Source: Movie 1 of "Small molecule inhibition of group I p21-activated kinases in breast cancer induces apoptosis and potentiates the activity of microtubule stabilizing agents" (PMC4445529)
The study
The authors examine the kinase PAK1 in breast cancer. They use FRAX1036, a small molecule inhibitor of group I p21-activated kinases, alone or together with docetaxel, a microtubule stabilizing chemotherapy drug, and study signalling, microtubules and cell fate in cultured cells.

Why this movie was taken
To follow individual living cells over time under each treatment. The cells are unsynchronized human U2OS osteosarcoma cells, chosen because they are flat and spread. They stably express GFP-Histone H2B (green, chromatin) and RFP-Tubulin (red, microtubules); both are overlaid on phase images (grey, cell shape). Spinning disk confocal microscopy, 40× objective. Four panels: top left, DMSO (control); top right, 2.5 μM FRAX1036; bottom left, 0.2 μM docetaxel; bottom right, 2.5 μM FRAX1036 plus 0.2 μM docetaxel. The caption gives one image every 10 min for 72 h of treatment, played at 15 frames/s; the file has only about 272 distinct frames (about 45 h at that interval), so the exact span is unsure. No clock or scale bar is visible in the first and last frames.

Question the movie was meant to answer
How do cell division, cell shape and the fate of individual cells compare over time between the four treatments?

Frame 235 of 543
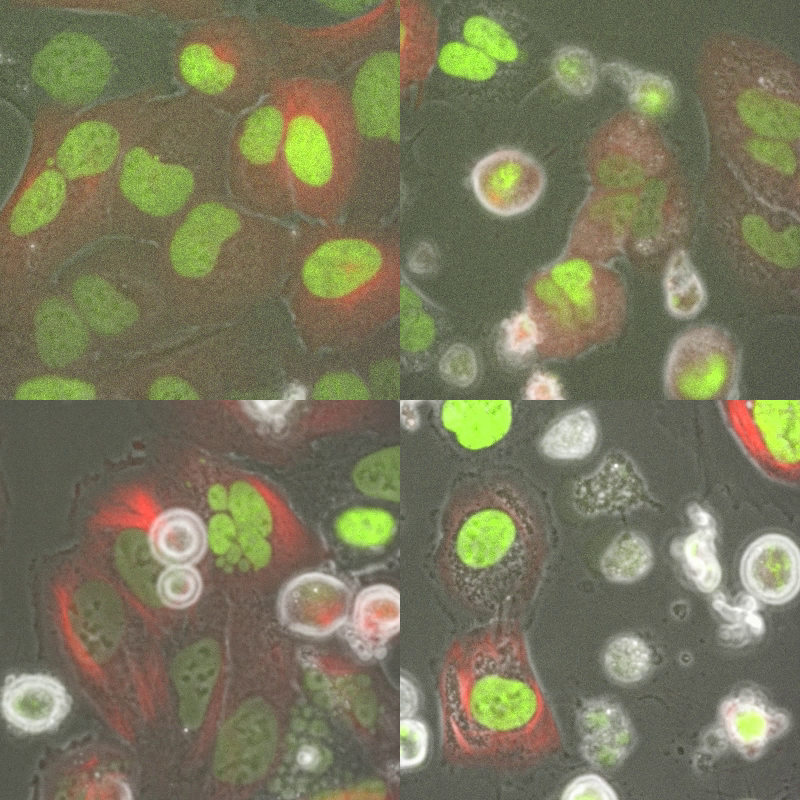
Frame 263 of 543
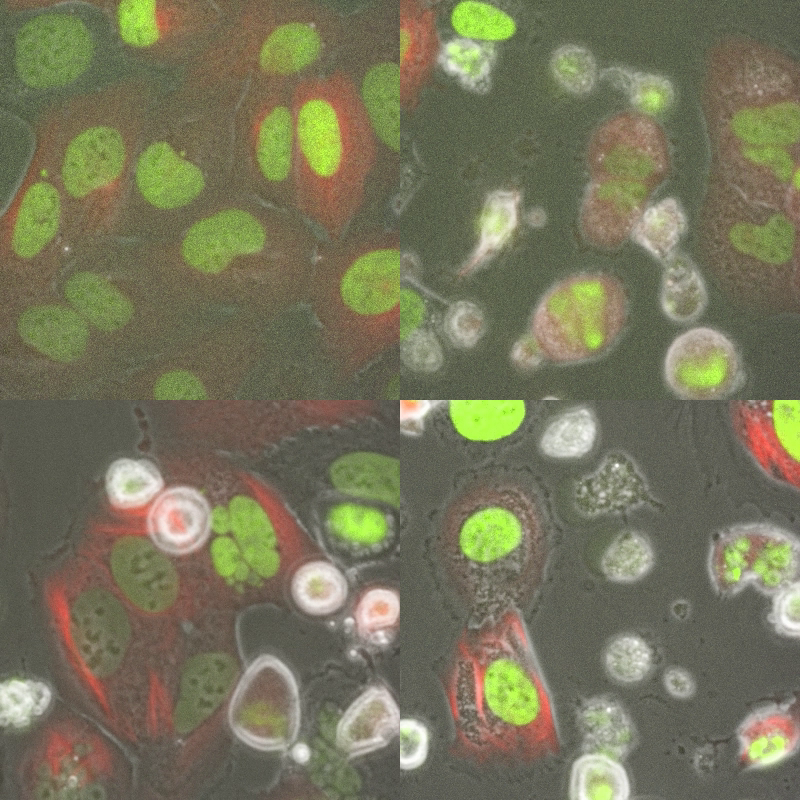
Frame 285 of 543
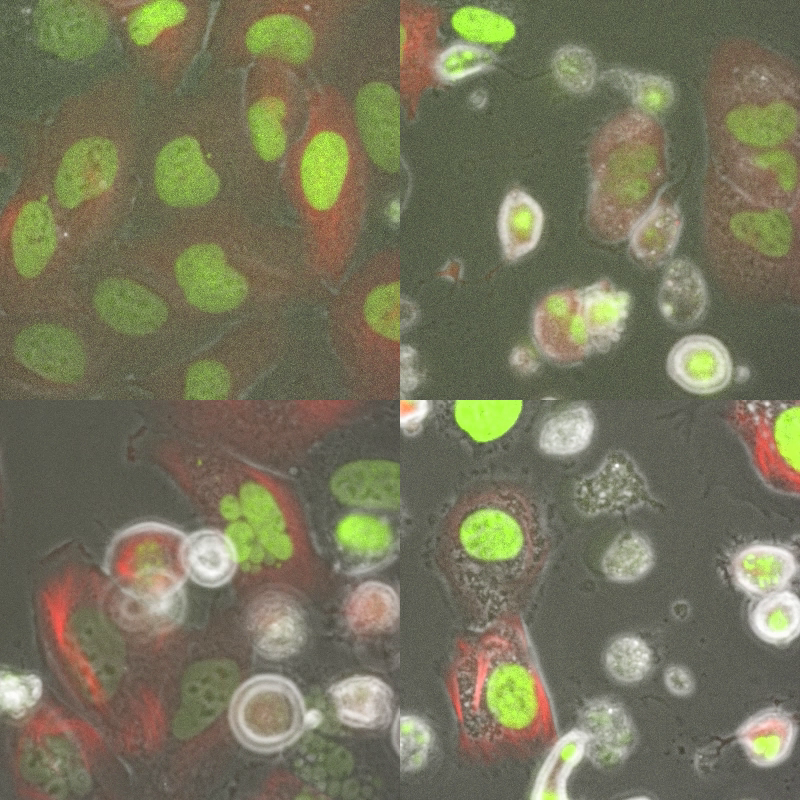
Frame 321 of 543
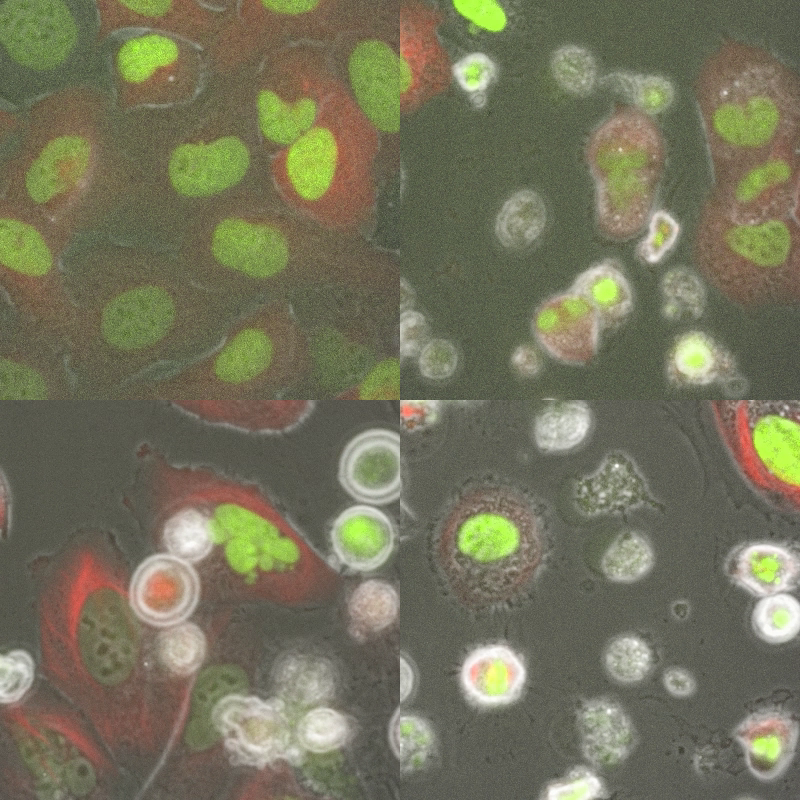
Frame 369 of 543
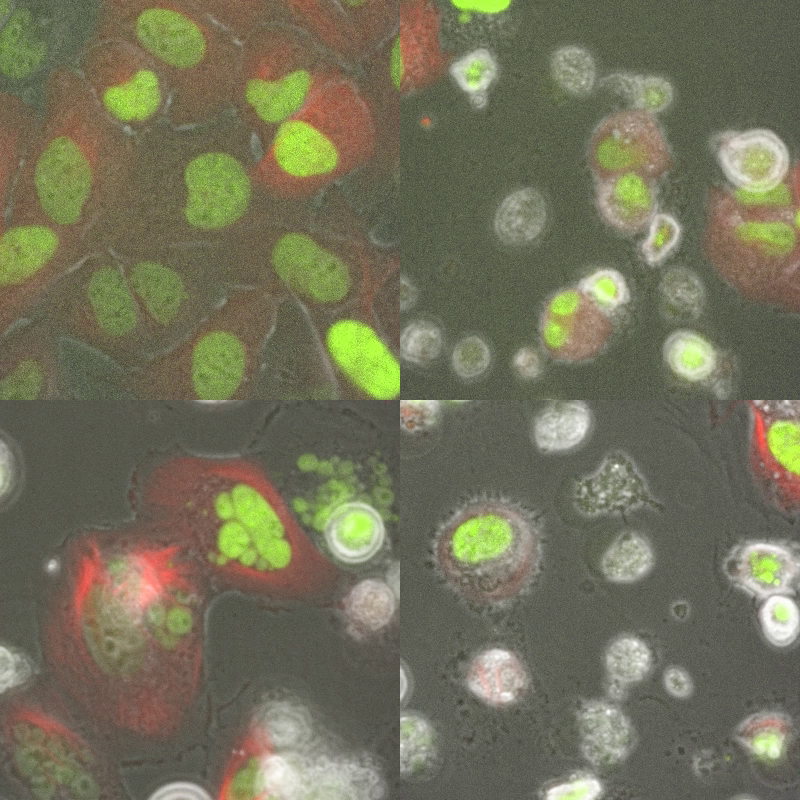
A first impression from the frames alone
The apparent 30 h mitotic arrest may be an interphase cell that slowly detached without dying. Seen: the cell draws its margin in gradually around an oval, bright nucleus between about frames 235 and 310, rather than rounding in one or two images. It then stays smooth and phase-bright to frame 527, with a broad, fairly even H2B disc and no evident plate, clumped chromosomes or central tubulin. Other docetaxel cells stay round for about 4 to 13 h and then bleb or re-spread. Inference: the slow entry, even chromatin and extreme duration fit rounding with an intact nucleus better than checkpoint arrest. The notes' arrest reading could inflate any mitotic duration measured from round shape alone. Saturated H2B could hide condensation.

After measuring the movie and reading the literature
Docetaxel-treated cell rounds for 31 hours, probably without mitosis
One cancer cell given docetaxel pulled in over hours and stayed round for about 31 hours, and its single, shrinking nucleus suggests, without proving, that it was a failing non-dividing cell rather than one stuck in division.

No envelope reporter, z-stack or viability dye exists for this movie, so whether this single cell entered mitosis, and whether it died, cannot be settled. The first reader's doubt about a 30 h arrest is reasonable; two additions to it are not supported.

The movie is 73 h long (438 distinct images), and the cell is round for about 31 h. It starts flat, with an oval, textured nucleus. From about frame 241 its margin draws in and granules gather round the nucleus. The nucleus shrinks by about 27% from frame 201 to 286 while the cell is still flat. The last rounding is faster, about one hour around frame 296, just as the neighbour lifts off.

That neighbour rounds at 296 and slips into micronuclei about 5 h later. While round, its chromatin is also a blurred, fairly even disc with the same pixel variation, so an even disc does not exclude mitosis. Green is saturated in the target, but the red part of the H2B colour is not. It shows one body, with a nucleolus-like hole that survives rounding by about 5 h. The internal pattern still correlates 0.49-0.53 after 2 h early in the round state, against 0.05 after 30 min in the neighbour. This test is weak. The target loses the correlation after frame 341. Dim interphase nuclei score low, and a second slow-rounding cell scores only 0.35 at 30 min against 0.24 for a plainly arrested cell. Integrated H2B signal also falls, which pure condensation would not give.

That second cell, in the combination panel, keeps a single nucleus while rounding over about 16 h, then blebs. It repeats the slow entry, not the long round state. I found no other docetaxel-alone example and did not count all cells.

My reading, at about 70%, is slow non-mitotic degeneration. A true 31 h arrest keeps about 18%, and a shorter mitosis or death in mitosis about 12%. Cause by docetaxel is inferred.

'Without dying' is not shown: the nucleus shrinks, forms a crescent and ends compact, and the cell drifts off after frame 533. Inflation of the paper's durations is not supported either: chromosomes and spindles were used in scoring and docetaxel points in Figure 4B end near 19 h. Figure S5C could not be opened. Interphase rounding resembling mitotic rounding is published over minutes (PMC10165398). What remains is one example over hours, a modest caution about scoring mitosis by shape.

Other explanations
1) True mitotic arrest of about 31 h: about 18%. For: final rounding in about 1 h, smooth round shape, disc size and CV like the mitotic neighbour, pattern change after 341. Against: nuclear shrinkage before rounding, persistent hole and no clumps, and duration beyond the plotted docetaxel maximum of about 19 h.
2) Retraction, then a shorter mitosis or death in mitosis, leaving a preserved round corpse: about 12%. For: crescent then compact chromatin after 365. Against: no blebbing, clumps or micronuclei in the frames sampled.
3) Display artefact (saturation, halo, defocus): not a full alternative, but it limits every late area, CV and intensity value. The unsaturated red view still shows one body.
4) Healthy detached cell 'without dying': cannot be separated from slow death without a viability dye; the shrinking, compacting nucleus makes good health unlikely.
5) Release by the neighbour lifting off at 295-297: may explain the abrupt last step, not the earlier nuclear shrinkage.

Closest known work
Nearest opened: PMC10165398 (passages): interphase HeLa cells round after partial loss of adhesion, by a path superficially like mitotic rounding. Same: non-mitotic rounding that resembles mitosis. Differs: enzymatic, about 15 min, not a taxane. What is left as new: one example over hours, lasting about 31 h, under docetaxel. PMC4445529 (opened, source): interphase death with FRAX1036, arrest then slippage with docetaxel; not this behaviour. PMC6838936 (opened, passages): label-free tracking that scores envelope loss, nucleolus loss 'and/or rounding up' as mitotic entry; this cell could mislead it. PMC3180452 (opened, passages): times mitosis from H2B nuclear area and intensity. PMC3006339 (opened, passages): slippage versus death; notes paclitaxel also perturbs interphase microtubules. PMC6962214 (not opened, abstract opening only): docetaxel, mitotic arrest and necroptosis.

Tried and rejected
H2B evenness (CV) as a mitosis test: fails, target and mitotic neighbour overlap. Pattern stability as a general test: weak, because dim interphase nuclei and the second slow-rounding cell also lose correlation; several control windows landed on background or left the cell. First tracker jumped to another cell after 369 and its combination and micronucleus tracks were poor; discarded, target re-seeded. Automated cell outline for the combination cell unusable before 329. Movie 2 as a repeat: no nuclear marker. Searches for taxane-induced interphase rounding gave no direct match; word search of titles and abstracts only. Not done: a full count of slow versus fast rounding in each panel.

